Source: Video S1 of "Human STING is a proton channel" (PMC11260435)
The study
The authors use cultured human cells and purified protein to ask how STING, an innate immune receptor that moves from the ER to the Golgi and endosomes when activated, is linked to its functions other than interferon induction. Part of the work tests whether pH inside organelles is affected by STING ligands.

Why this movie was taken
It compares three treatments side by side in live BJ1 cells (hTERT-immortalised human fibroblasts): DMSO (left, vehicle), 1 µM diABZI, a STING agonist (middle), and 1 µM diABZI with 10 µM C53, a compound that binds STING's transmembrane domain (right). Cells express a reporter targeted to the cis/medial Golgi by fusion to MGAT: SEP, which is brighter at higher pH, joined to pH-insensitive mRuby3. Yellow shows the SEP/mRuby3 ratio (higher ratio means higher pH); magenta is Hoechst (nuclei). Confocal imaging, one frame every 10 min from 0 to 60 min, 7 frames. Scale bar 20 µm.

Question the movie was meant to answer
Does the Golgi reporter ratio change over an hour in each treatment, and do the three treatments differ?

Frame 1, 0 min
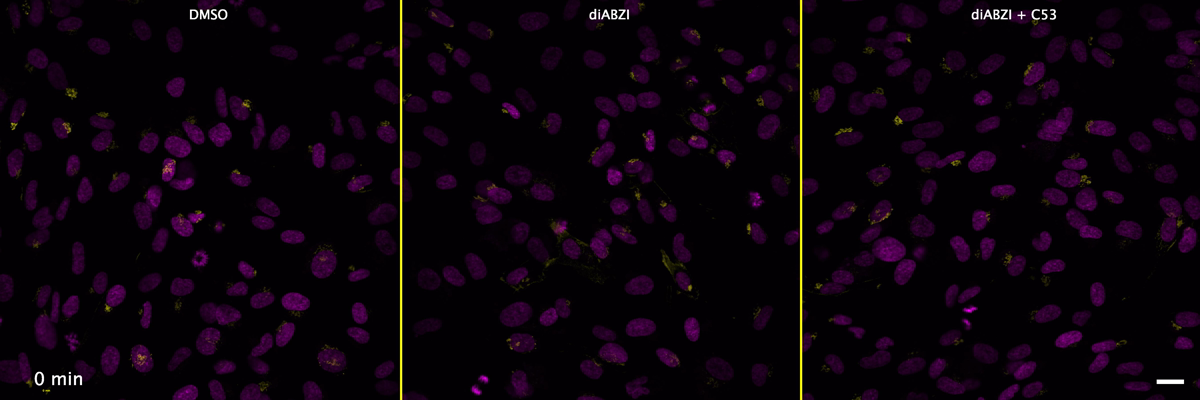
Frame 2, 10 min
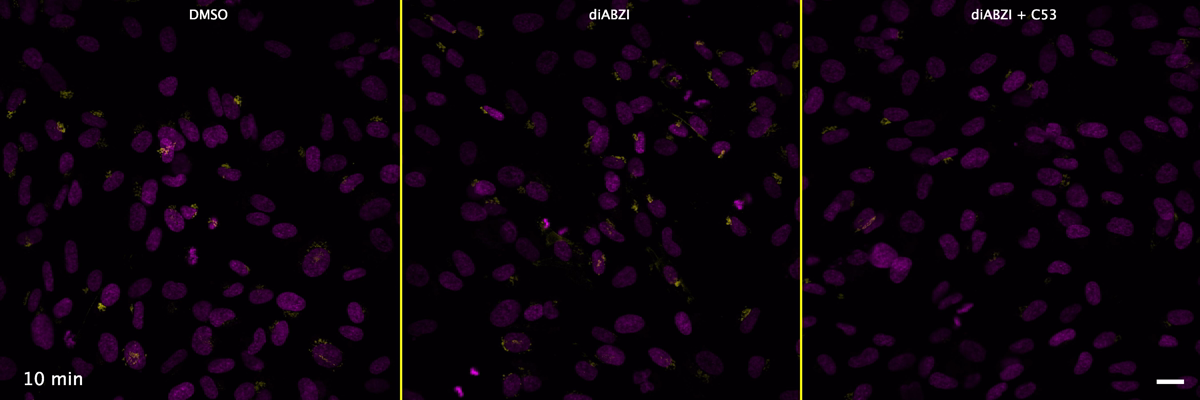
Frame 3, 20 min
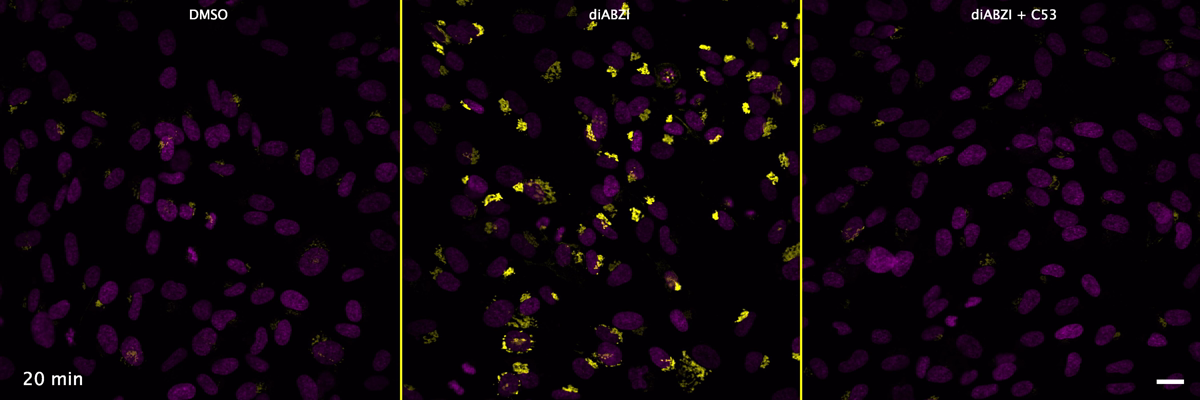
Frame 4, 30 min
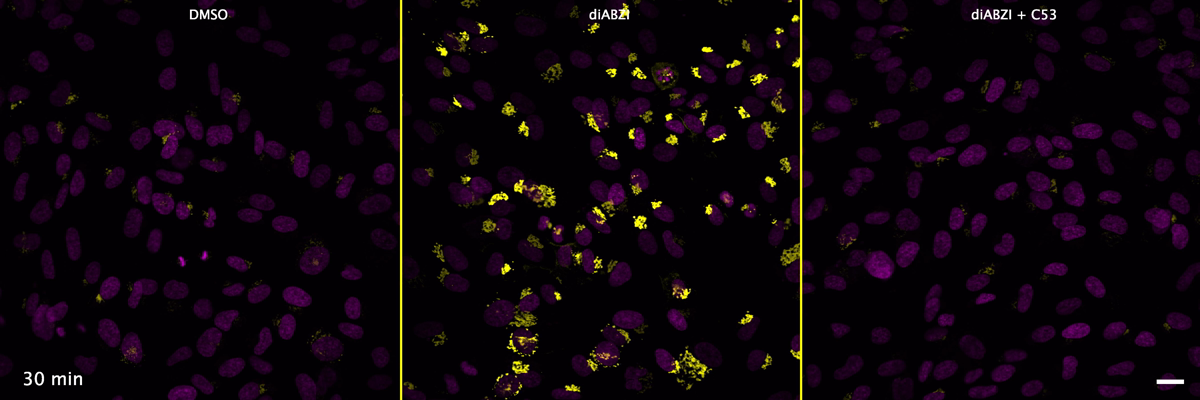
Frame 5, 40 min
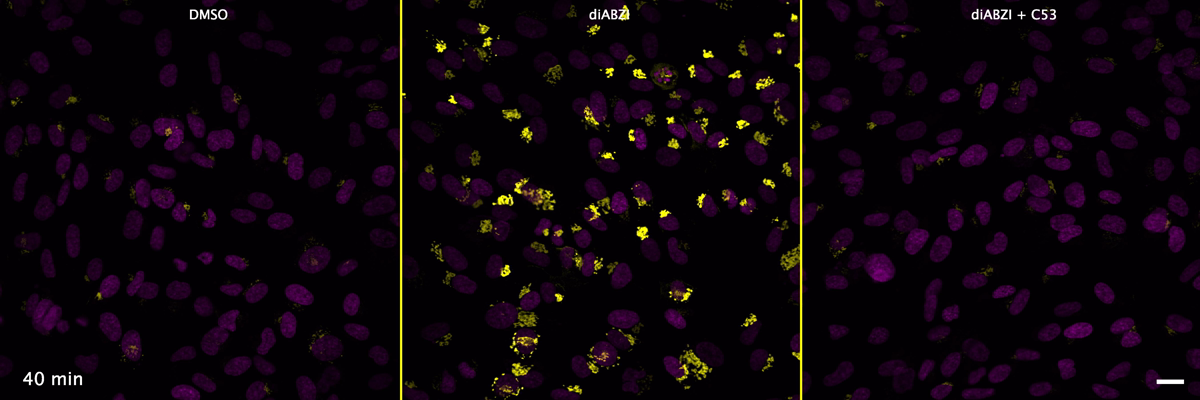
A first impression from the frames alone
The Golgi lumen loses acidity across the population within one 10 min interval after a silent lag. Seen: at 10 min diABZI ribbons are still as low as DMSO, but by 20 min most of the field is high and many ribbons reach display saturation, with only modest catching-up later. Known: STING leaves the ER in carriers and reaches the Golgi, so cells loading at their own pace might be expected to rise gradually. Inference: near-synchronous crossing suggests a cooperative step, such as STING clustering past a threshold once at the Golgi, or a shared drug-arrival delay. A saturating display and coarse sampling could exaggerate the sharpness.

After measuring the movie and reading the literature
Golgi pH jump after STING drug: already plotted
After a STING-activating drug, most Golgi in one field change little by 10 minutes and are clearly less acidic by 20 minutes; the source paper already plots this timing, and the movie cannot show whether a switch-like step causes it.

The decisive test is missing: fast, unsaturated pH traces of single Golgi with endogenous STING and a known drug-addition time. The cause of the jump is therefore untested here.

The jump itself is real in this field. With one measure applied to all panels, 32 of 35 diABZI Golgi regions have brightened by 20 min, against 0 of 32 with DMSO and 1 of 34 with C53. Of 50 diABZI regions chosen when bright, 43 pass half of their rise at the 20-min frame and 7 at 30 min.

Two parts of the description are too strong. The lag is silent for most cells, not all: 10 of 32 tracked diABZI cells are already up at 10 min, against 2 of 49 in DMSO (p = 0.001). The rise is also less uniform than it looks. Among 22 regions that never saturate, the median at 20 min is 74% of peak, and 7 cross half-rise later. Ten-minute bins allow a spread among cells of up to 3.5 min SD.

I favour transport of STING to the Golgi followed by a graded loss of acidity, at about 65%. In Video S2, where STING is visible, the pH ratio follows Golgi STING (r = 0.97-0.98) with an exponent of 0.62-0.64, not a threshold shape, at four mask settings. A model without cooperativity can reproduce the jump, though only with an assumed lag of about 8-10 min and near-linear leak.

Several results speak against this reading. Video S2 is a single overexpressing cell. It is about 55% risen by 10 min, much earlier than the population curves, including those with re-expressed STING. Its mRuby3 total rises 24% in the first step, so focus may contribute. In U2OS cells most STING reaches the Golgi only an hour after diABZI. Slow drug entry or an uncertain clock remains possible, about 20%: bafilomycin curves are already raised at 0 min, so time zero may follow drug addition. A cooperative step is about 12%.

The C53 panel does not help. It dims at 10 min in 22 of 34 regions, and C53 is reported to stop STING before the Golgi.

The source paper already plots this time course in Figs 1B, 2B, 3D and S2D and shows each time point in S1C. I viewed all main and supplementary figures. None gives per-cell onset times, and the passages read do not discuss a lag or threshold. What remains new is per-Golgi timing too coarse to decide the mechanism.

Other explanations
1. Shared delay in drug entry or in the clock, about 20% as main cause. For: Methods give no addition time; all panels shift between frames 1 and 2. Against: BafA1 acts by the 10-min point, but only about 70% (Fig. 1B) to 90% (2B) of its MGAT rise, and GALT is slower. BafA1 curves also start above DMSO at 0 min (about 9.9 vs 5.4; 8.3 vs 5.5; read by eye), which suggests that drug may precede the 0-min frame. So the panel shift does not date drug addition, and BafA1 does not rule out slow diABZI entry. Untested.
2. Cooperative threshold, about 12%. For: 43/50 half-rises in one interval; small 10-min change in Figs 2B and 3D; bulk STING may arrive more slowly. Against: Video S2, 1 of 1 cell, exponent below 1; 10/32 tracked cells up at 10 min; known clustering is at the TGN at 30-60 min, whereas the rise here is at 20 min in a cis/medial reporter. Not excluded for endogenous STING.
3. Pure display or focus artefact, about 3%. For: clipping, weak sensor below pH 6.5. Against: the plotted ratio curves and the separate SEP channel show the jump; 0/32 DMSO regions rise.
C53 caveat: PMC10897221 reports that C53 given with agonist blocks STING at a pre-Golgi stage, so this panel cannot separate channel block from failed arrival.

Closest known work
PMC11260435 (source, opened): nearest; same experiment and time course as population means. Left as new: only per-Golgi timing from display grey values in one field (43/50), too coarse to show synchrony.
PMC10897221 (opened): STING deacidifies post-Golgi vesicles, lyso-pHluorin puncta at 60-120 min; reports uniform STING trafficking across a U2OS population, slower trafficking with diABZI, and C53 blocking Golgi arrival. Different sensor, compartment and time scale.
PMC10784591 (opened): STING at cis-Golgi at 10 min, TGN at 30-60 min after DMXAA; no Golgi pH in the passages read.
PMC10511044 (opened): TBK1 puncta from 18 min, 30-s imaging; comparable lag, no Golgi pH in the passages read.
PMC7716379 (opened): LC3B lipidation; no relevant kinetics in the passage found.
No paper in the eight searches' visible results (27 and no others run) was seen to test a threshold for Golgi pH; six searches were run.

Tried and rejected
Defocus as the cause of the low 10-min diABZI value: rejected. C53 as a control at 10 min: rejected, 22/34 regions dim. Saturation as the whole cause: rejected, 15/22 unsaturated regions still cross half-rise at frame 3. Tight synchrony: not resolvable. The frame 1-2 shift as a marker of drug addition: withdrawn, since BafA1 is already raised at 0 min. Video S2 as an effect of one mask threshold: rejected, four thresholds agree. Model with 6 min lag: does not match.

